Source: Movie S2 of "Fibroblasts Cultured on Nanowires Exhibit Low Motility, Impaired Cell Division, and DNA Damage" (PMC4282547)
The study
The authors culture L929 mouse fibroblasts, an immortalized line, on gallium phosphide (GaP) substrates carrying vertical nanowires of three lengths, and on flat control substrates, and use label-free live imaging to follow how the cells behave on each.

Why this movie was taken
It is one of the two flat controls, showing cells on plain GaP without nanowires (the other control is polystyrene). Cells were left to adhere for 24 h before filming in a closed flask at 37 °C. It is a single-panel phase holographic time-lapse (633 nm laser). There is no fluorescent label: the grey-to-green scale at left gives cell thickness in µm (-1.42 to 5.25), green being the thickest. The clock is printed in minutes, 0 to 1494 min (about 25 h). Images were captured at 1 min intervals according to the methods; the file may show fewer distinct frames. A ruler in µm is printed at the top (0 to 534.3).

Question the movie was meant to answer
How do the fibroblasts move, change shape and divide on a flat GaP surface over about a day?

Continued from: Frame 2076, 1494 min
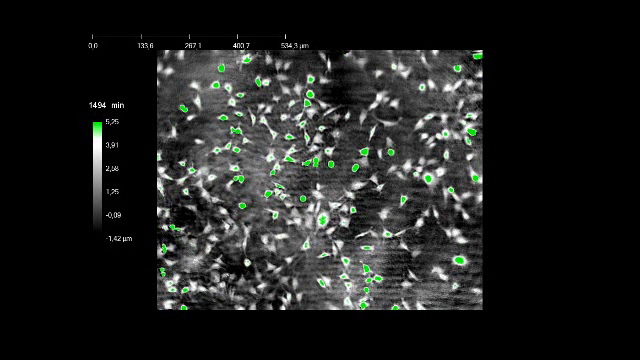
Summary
L929 fibroblasts on flat GaP cycle between two states. Spread cells are low and crawl, presumably using integrin adhesion and actomyosin. To divide, they release, round into tall spheres, cleave and respread. Roughly 85 mostly separate cells at the start become well over 200 detectable ones by 1494 min, a lower limit because crowding hides some. Mitosis is seen in every closely followed stretch. Rounding is often complete within about 6 min, though some cells thicken for much longer first. Cleavage usually follows 15–40 min after rounding, and daughters flatten 20–50 min after that, then disperse as tapered or branched cells. About 14 tall rounded cells or pairs stand at 150 min, 18 at 809, 20 at 1075, 10–12 at 1305 and 18–20 at 1396. These swings look more like cohort timing than lasting arrest. At least one division probably fails, leaving a single broad cell. Late counts are less certain, because background shifts push some attached cells to the top of the scale.

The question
The movie answers clearly for shape and division, and partly for movement. Spread cells taper, branch and round, then return to spread shapes. Divisions continue throughout, as in the 63–111, 306–351, 486–541 and 1390–1396 min frames. Cells that could be followed for an hour between 54 and 1075 min moved a median net distance of about 30 µm, the middle half roughly 20–45 µm, with no clear slowing as the field filled. Movement is uneven: sisters part by about 120 µm by 462 min, while a broad central cell drifts at about 9 µm/h late on. Fast, crowded and rounded cells are under-sampled, lineages would need full tracking, and an effect of nanowires needs the other movies.

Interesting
First, sister cells often readhere at different times: right of centre, one daughter is low by about 378 min while the other stays tall past 399. They may inherit unequal retraction fibres or adhesions. I am confident of the asymmetry, not its cause. Other pairs flatten together about 30 min after cleavage. Paxillin and membrane reporters, with laser cutting of fibres, would test this.

Second, the rounded phase lasts about 15–20 min in some cells, 75 or 100 in others, and about three hours in one that still cleaves, round from about 979 to 1155 min. Spindle-checkpoint delay is a reasonable guess, and aneuploidy in this line could contribute. I am fairly sure of the variation. Chromosome and cyclin B reporters, plus checkpoint inhibition, would test it.

Third, failed division may make the broad, non-dividing cells. Right of centre, a cell furrows by 456 min, loses its cleft and by 508 spreads as one cell, which stays single and unusually broad to the end, about 17 h. The broad central cell, followed from about 500 min, also never divides, but its origin is not seen. In a related study, multinuclear L929 cells were more prominent on flat GaP than on polystyrene [PMC4686997]. The lost furrow and the persistence are fairly secure; two nuclei in either cell is a guess. DNA staining and a cell-cycle reporter would settle it.

